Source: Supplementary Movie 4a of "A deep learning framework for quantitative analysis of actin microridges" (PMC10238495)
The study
The authors film the outer (peridermal) skin cells of living, anaesthetised zebrafish embryos at about 48 h after fertilisation. They use a neural network to segment microridges, actin-rich protrusions on the apical cell surface, and measure their shape and movement.

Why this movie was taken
It is input for the flow analysis. It appears to show a small square region, about 4.3 µm wide, of one tracked wild-type flank cell (the cell of Movie 2); the file has no detailed caption, so the flank origin is inferred from the text. The embryo carries Tg(actb1:GFP-utrCH), which marks actin. Single panel, averaged through the periderm slices. False colour is GFP intensity inside segmented microridges (colour bar 0 to 255, blue low, red high); dark blue is background set to zero. Axes in µm. Confocal stacks were taken about every 0.5 min; 21 frames, no clock printed.

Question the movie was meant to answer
How do the microridges and the actin signal within them change, if at all, from frame to frame in this region?

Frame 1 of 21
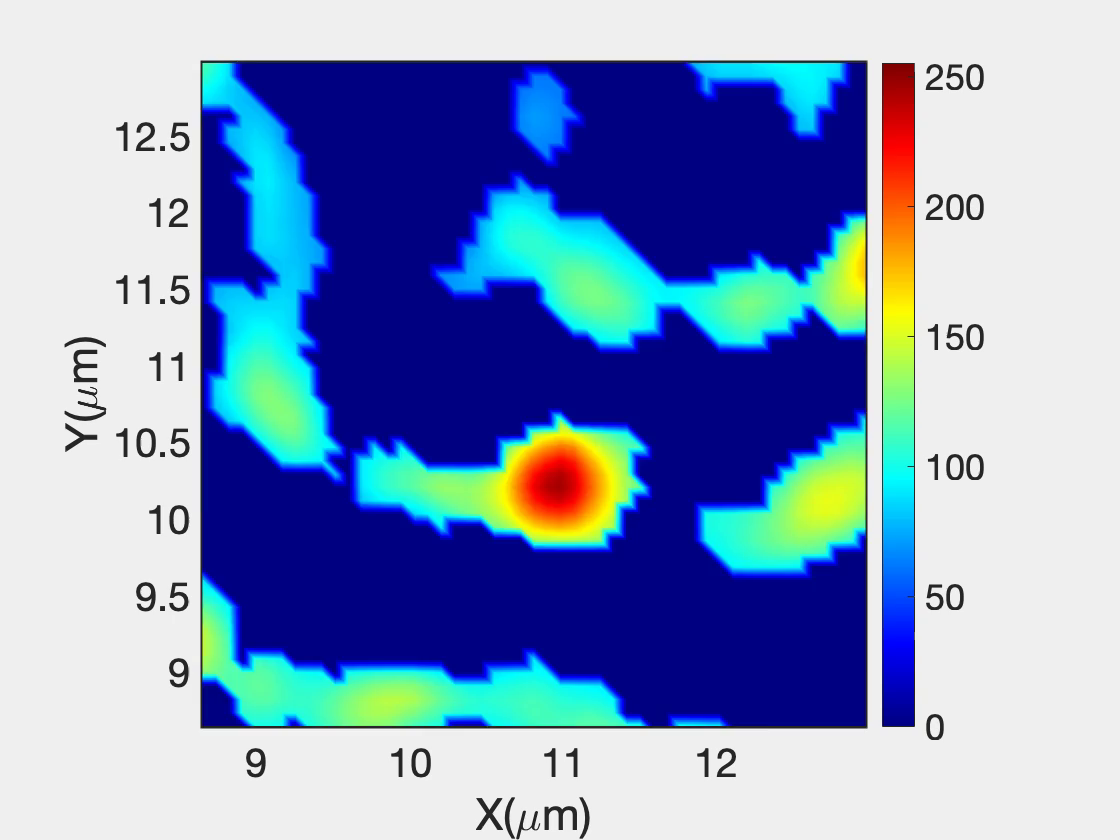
The outermost skin cell of the zebrafish embryo builds microridges, long narrow folds of its apical membrane filled with actin filaments. GFP-utrophin CH binds F-actin, preferring the more stable filaments (PMC4309568), so its brightness reports roughly how much stable F-actin lies at each point along a ridge. In earlier work on this periderm, finger-like actin pegs merged into ridges with the help of Arp2/3 and cortical myosin II contraction, while keratin filaments stabilised mature ridges (PMC7535935); another study found myosin II dispensable for ridge length (PMC4309568). The ridges help hold the glycan layer on the skin (PMC6704121). This series asks whether ridges move, join or break, and whether actin redistributes within them, from one half-minute to the next.

At the start, the cell already carries elongated ridges, separated by ridge-free membrane. The labelled bands are about half a micrometre wide, broader than the roughly 0.16 µm folds measured by electron microscopy (PMC6704121), because optical blur and segmentation widen them. Actin is uneven along them. One short ridge in the middle ends in a very dense actin cluster, with signal near the top of the scale, and tapers into a weaker tail that stops just short of a neighbouring ridge. The ridge above it is beaded, its actin-rich segments joined by thin necks that could be sites of recent fusion or coming breakage. A small, weak isolated patch may be a peg, or a ridge fragment just above the segmentation limit. A single frame cannot tell whether the dense cluster is growing, contracting or stable.

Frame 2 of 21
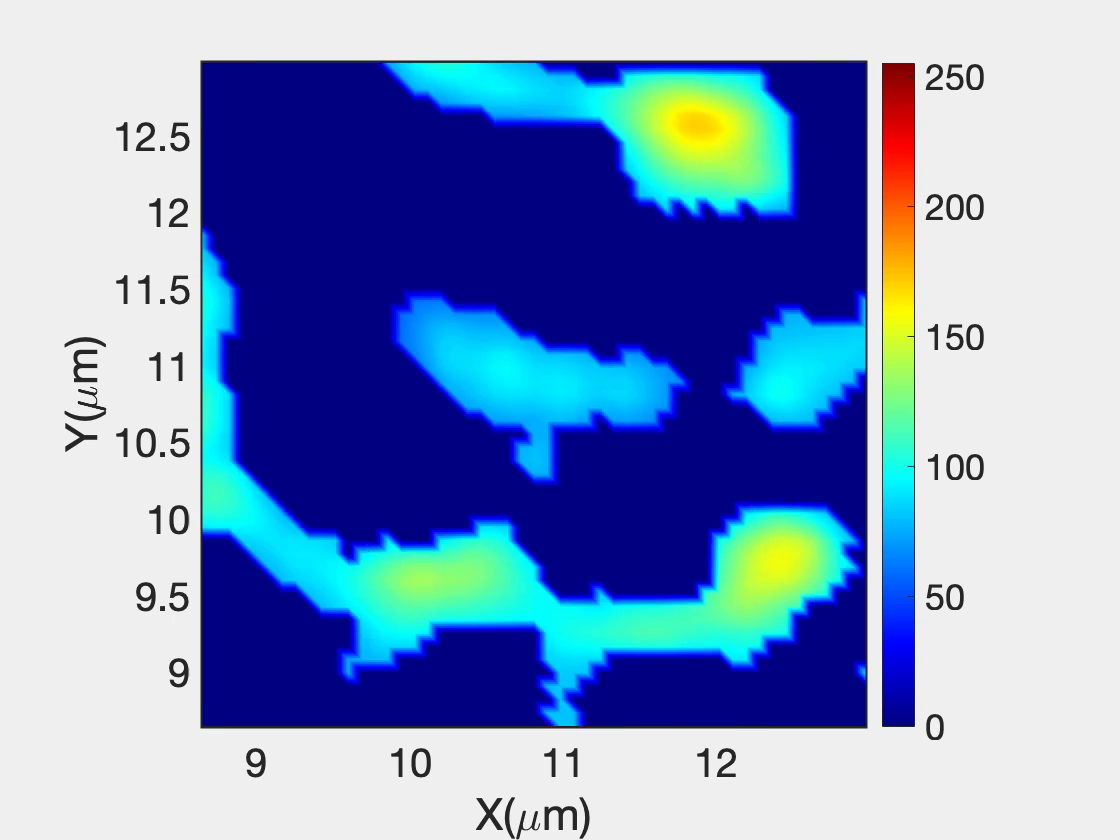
The ridge pattern shifts as a sheet while actin within individual ridges is redistributed. Most structures can be matched if the whole pattern has moved about 0.9 µm, toward the lower-left corner. In the companion whole-cell view (Movie 2) each frame is re-centred on the traced outline of the cell, and that outline changes, so this common motion says little about ridge flow; ridges at the margins entered or left the region and need not have grown or vanished.

Relative to that shift, the dense cluster has lost much of its F-actin: its counterpart falls from near 245 to about 135. It now lies in a continuous ridge linked to neighbours on both sides, across what were gaps. The beaded ridge above changes unevenly: one thin neck has filled, another has become a gap, and its signal is weaker. The end of the next ridge up does the opposite. Just outside the region before, it was weak in the whole-cell view (about 110) and now carries a cluster near 170. Each frame appears scaled to its own brightest point, so overall dimming means little, but one cluster fading while another builds and the right-hand node stays near 160 is uneven. Actin turnover or local contraction could do this, joining some segments while others part. The isolated weak patch has no clear counterpart.

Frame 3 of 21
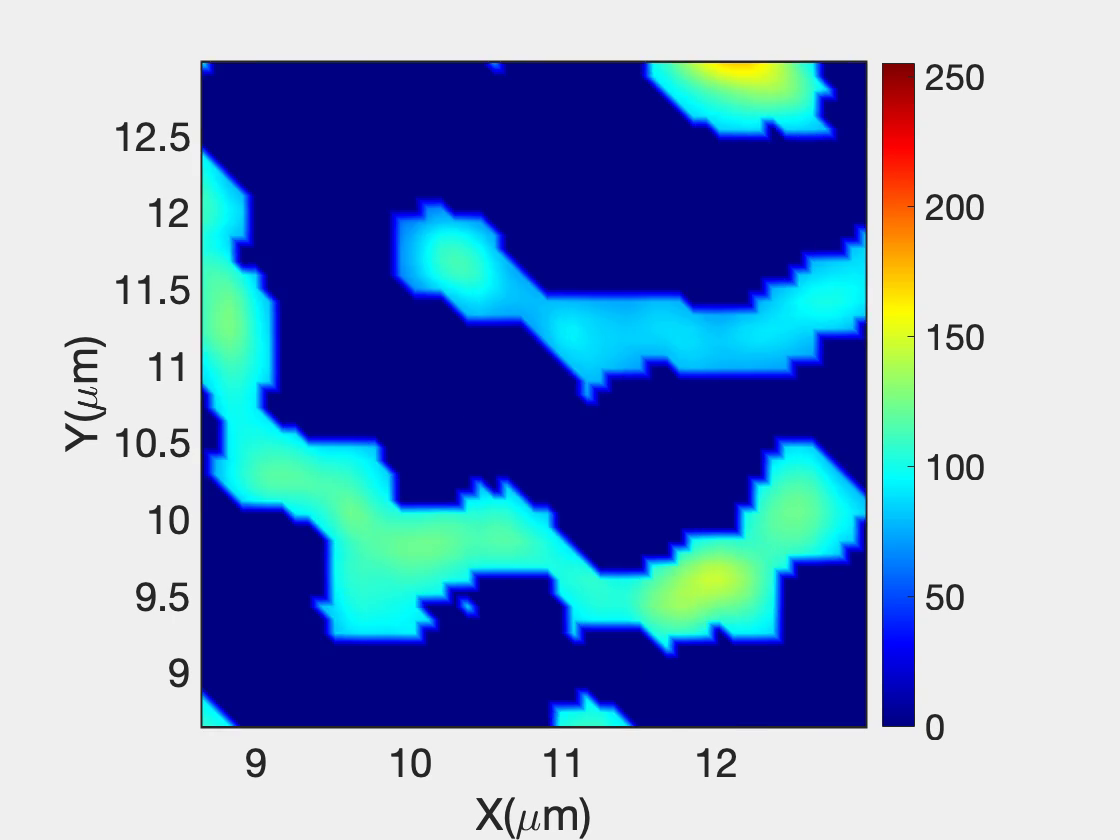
The common motion has largely reversed: the ridges have moved about 0.4 µm back along the previous path. Because each frame is centred on the cell's outline, this probably reflects a change in that outline or framing rather than directed cortical flow. Individual ridges still remodel on top of it.

In the middle ridge, the gap to its right-hand segment has closed again, with weak actin (about 80 to 90) bridging it. This could be rejoining, or a thin link that never parted and only dipped below the segmentation threshold, so the earlier breakage is now less certain. The ridge's free left end has become denser in actin, and its side spur is shorter.

In the lower ridge, the right-hand node falls from about 160 to 120 while the adjacent stretch rises from about 110 to 150. F-actin may be shifting along the ridge, or depolymerising at one site while assembling at the next; intensity cannot separate these. A thin branch below this ridge now appears detached.

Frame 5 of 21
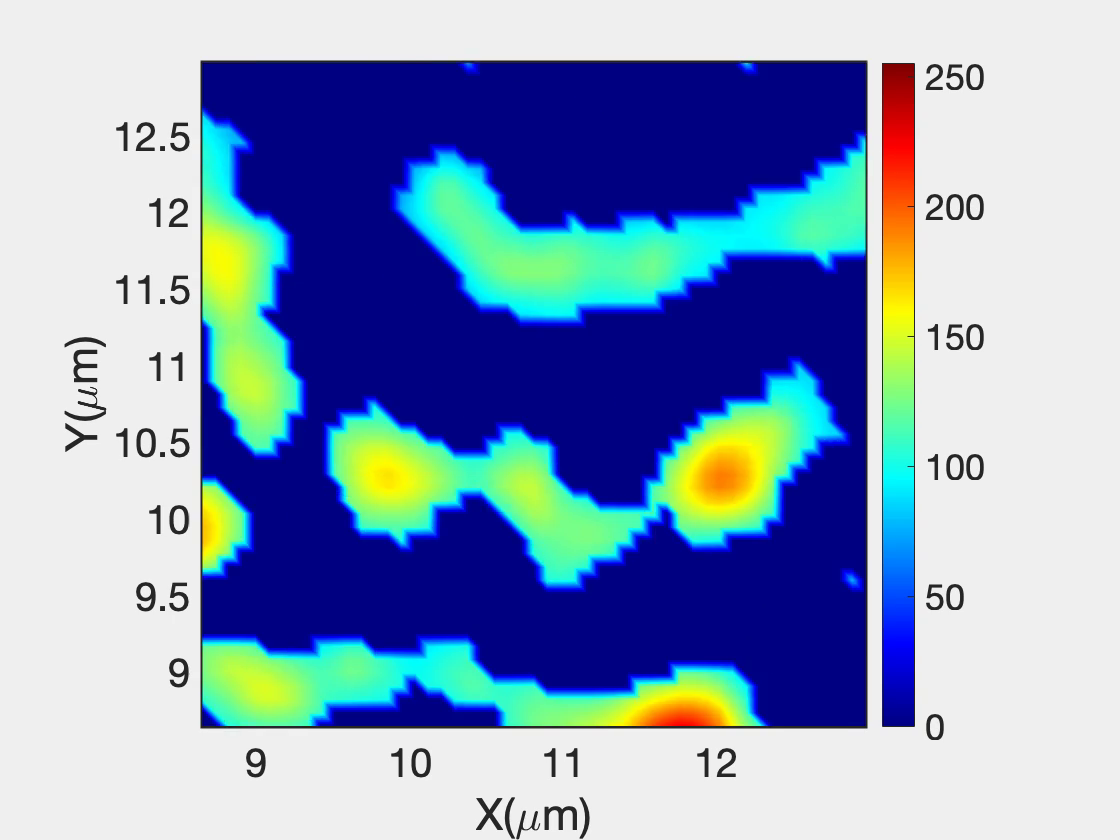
The lower ridge is breaking up into actin-rich beads. Over about a minute its connection to the left-hand ridge thins to a narrow neck and then opens as a gap, while the ridge itself becomes three segments joined by narrow necks. Its two right-hand nodes, about 150 and 120, give way to one cluster near 200, and the stretch beside it shrinks to a thread. F-actin is probably being gathered into the cluster by local contraction, or assembling there while neighbouring filaments disassemble.

GFP-utrophin rises in nearly every ridge and then partly falls, so a shared change in focus or in how the frame was scaled to its brightest point probably explains much of the brightening. The uneven beading is harder to explain that way, though the threshold may exaggerate the gaps.

The pattern shifts right and then swings back up and left, in step across the region, so this motion is not ridge-by-ridge movement. The middle ridge's right-hand link opens and closes once more, so the earlier "breakage" there is more likely a weak link crossing the segmentation threshold.

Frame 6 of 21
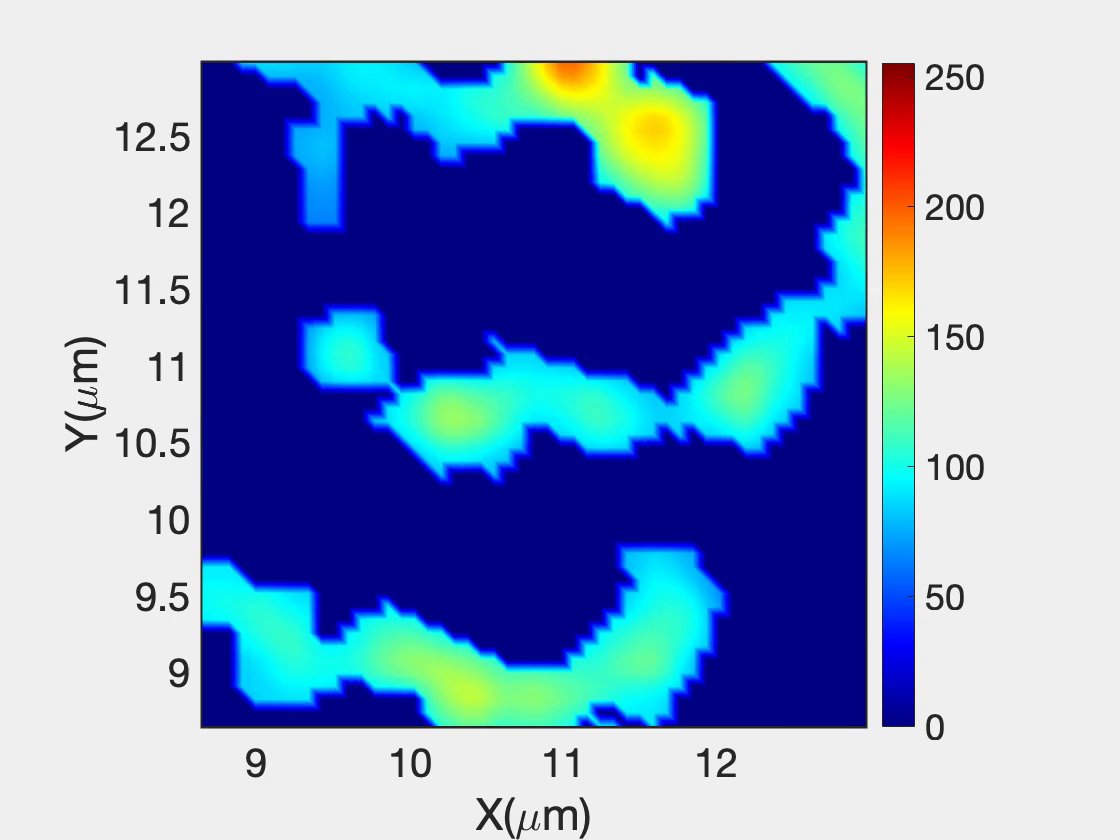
The lower ridge has rejoined rather than finishing its break-up. The whole pattern has shifted about 1.3 µm, down and left, so the strongly actin-rich ridge now entering at the top edge was outside the region before; the whole-cell view shows its cluster already present there.

Relative to that shift, GFP-utrophin in the lower ridge's right-hand cluster falls from about 195 to 120 and in its left bead from about 170 to 105. The middle stretch holds near 145, and the thread beside the cluster fills in. The gap to the left-hand ridge also appears bridged. Local contraction may have relaxed, letting F-actin spread back, or the clusters may have disassembled while the links regrew. My earlier "breaking up" was therefore probably reversible beading.

The middle ridge does the opposite: its left end is almost pinched off and its right-hand link narrows, while its bend stays near 130. These uneven changes argue against focus alone, though thresholding may exaggerate the necks.

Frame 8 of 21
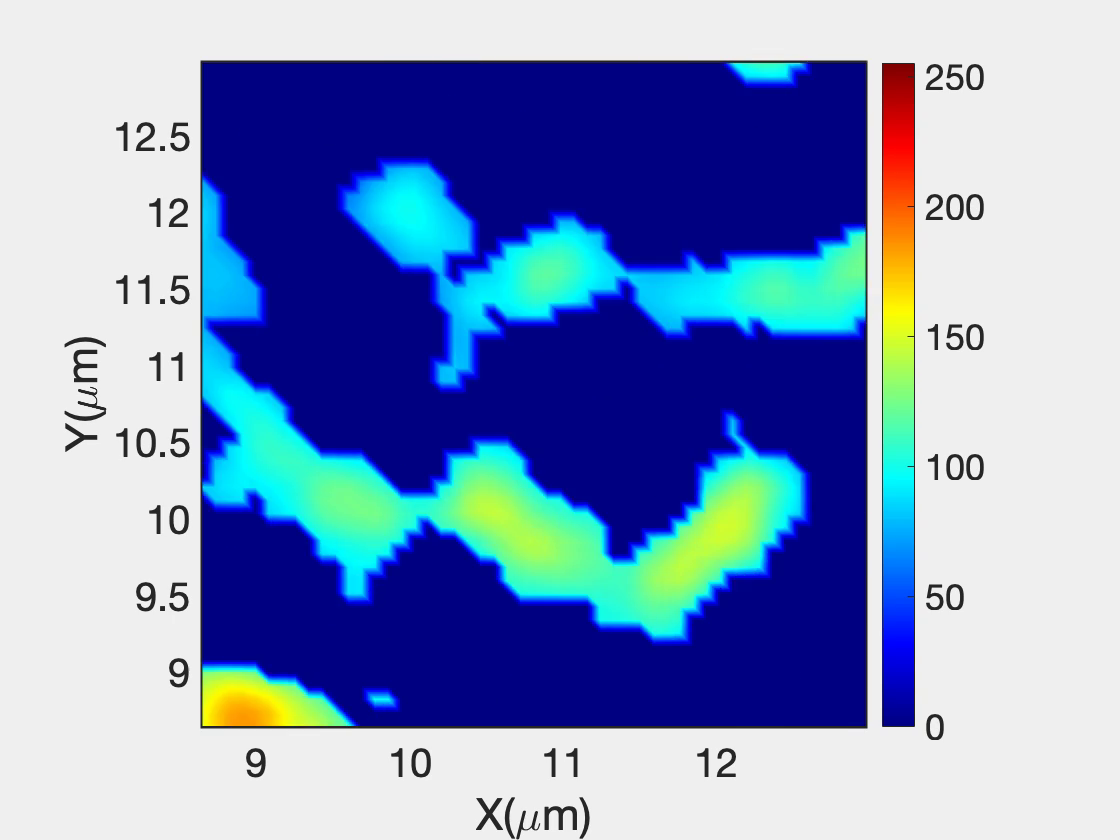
The ridges keep beading and re-linking along their length without permanently breaking. The middle ridge's weak point appears to move: after allowing for common motion, the earlier right-hand neck fills with actin while a gap opens nearer the left, at what was a shallow waist. There the left segment compacts from about 1.7 to 1.1 µm and peaks near 165; half a minute later it is back near 115, with thin threads linking it to both neighbours. Local contraction followed by relaxation would fit, as would rapid actin turnover.

GFP-utrophin rises and falls in most ridges together, so focus or frame scaling probably contributes, but the middle ridge's right segment stays near 115 to 125. In the lower ridge, the right arm ends brighter (about 120 to 150) while the centre returns to about 145, so actin has probably been assembled or gathered in that arm; the left neck fills, then narrows again.

The pattern drifts right and down, then about 1.1 µm up, carrying the dense upper ridge out of the region. The whole-cell view shows that it also lost F-actin, from about 210 to 140 in both its clusters, while a cluster on the next ridge to the right held near 205. That local loss fits disassembly or dispersal rather than dimming of the whole frame.

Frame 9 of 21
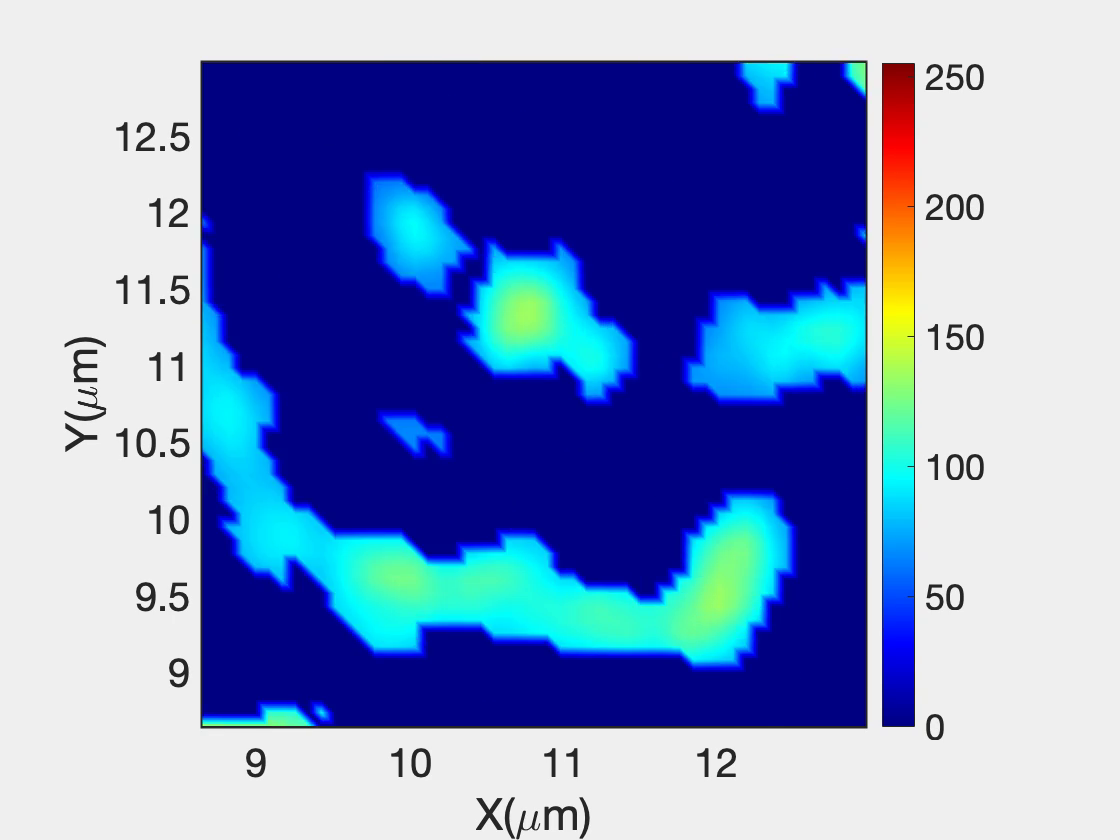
The two ridges again behave in opposite ways: the middle one separates into actin-rich islands while the lower one becomes continuous. In the middle ridge, both threads around the central segment are lost and the right-hand gap reaches about 0.4 µm, yet the segment's peak rises from about 115 to 135 as its neighbours stay level or dim. Local contraction could be gathering F-actin there, or filaments could be assembling in the island while the weak links disassemble. A faint patch below is probably a remnant of the earlier downward thread. Since these links have reopened before, this is not yet permanent breakage.

In the lower ridge, GFP-utrophin evens out: the left neck fills, the central peak falls from about 145 to 110 and the right arm from about 150 to 135. Relaxation or turnover could explain this, with focus perhaps adding to the dimming.

Structures shift downward by amounts that fall off gradually toward the top, from about 0.3 to 0.5 µm in the lower ridge to about 0.1 µm or less in the uppermost ones, including the middle ridge's left end. A slight change in the fit of the cell's outline would stretch the pattern this way, so I would not read it as one ridge segment moving on its own.

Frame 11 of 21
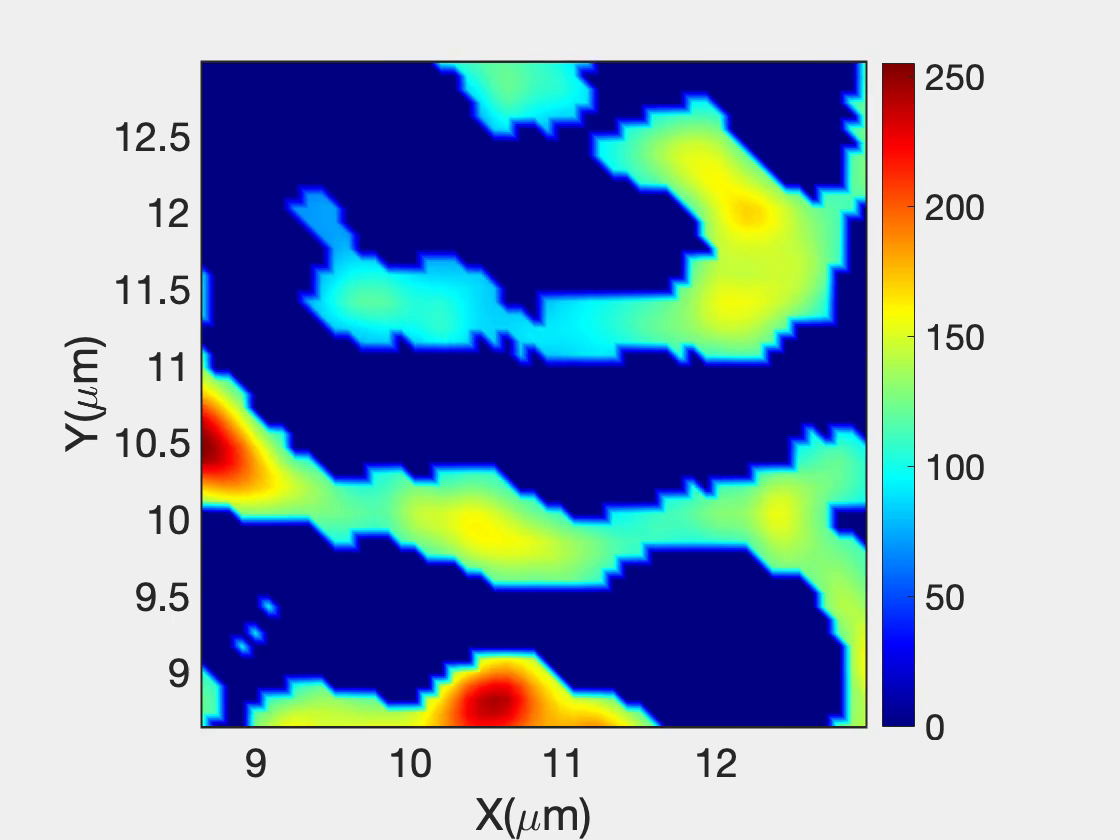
The middle ridge's islands rejoin at the first step, so its separation was again temporary, and F-actin builds up mainly in existing clusters. GFP-utrophin rises from about 135 to 205 in the central segment and from about 135 to 215 in the lower ridge's right arm, while stretches between clusters rise much less. Focus or frame scaling may add to this, but such uneven gain suggests local assembly or contraction gathering filaments.

The next frame does not appear to follow from this one. Across the surrounding cell surface the ridge pattern matches the previous frame poorly (correlation about 0.4, against about 0.8 to 0.9 for the earlier steps), and no common shift brings the ridges into line. It matches every other frame so far no better than about 0.5. The lower ridge is dense at its left bend (near 250) instead of its right arm, the ridge below carries another dense cluster, and the upper curved ridge joins its neighbour near the right edge. A ridge network that changed little per half-minute is unlikely to rebuild itself in one interval, so this frame may be out of time order, and I would not read its dense clusters as sudden assembly or its links as new growth.

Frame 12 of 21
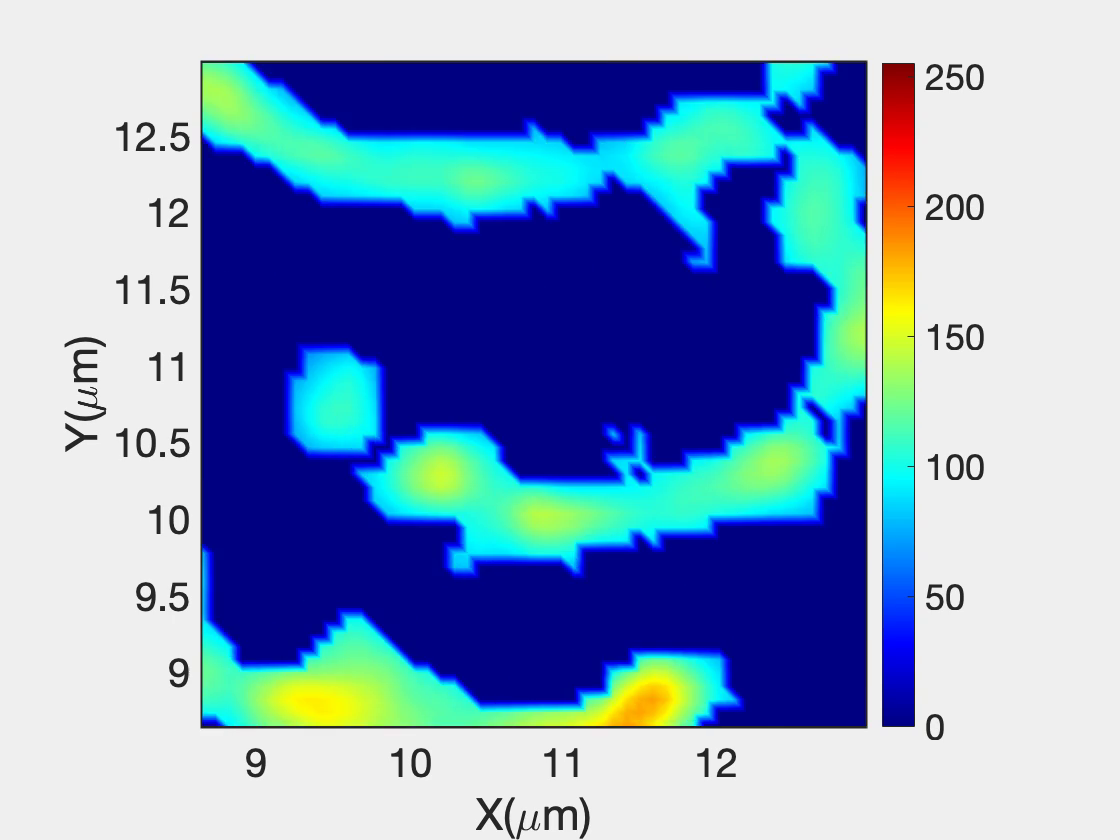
The ridges return to the arrangement seen before the mismatched frame. The surrounding pattern matches the frame before that one closely (correlation about 0.85, after a common shift of about 1 µm, mainly downward) but not the mismatched frame itself (about 0.46). The large rearrangement is therefore best explained by one frame out of time order, not by the cell rebuilding its ridges or by a large movement.

Compared with that earlier frame, the middle ridge loses actin from its central cluster (about 205 to 150), while its right part rises slightly (about 115 to 135). Its left bead, then joined by a narrow neck, is now a separate weak round patch about 0.6 µm across (about 140 to 105). The patch is therefore probably a pinched-off end of the ridge rather than a new peg, though thresholding could make this narrow gap. The lower ridge's right arm, now cut by the region's edge, falls from about 215 to 185. The clusters that built up are thus losing some F-actin, by turnover or relaxation.

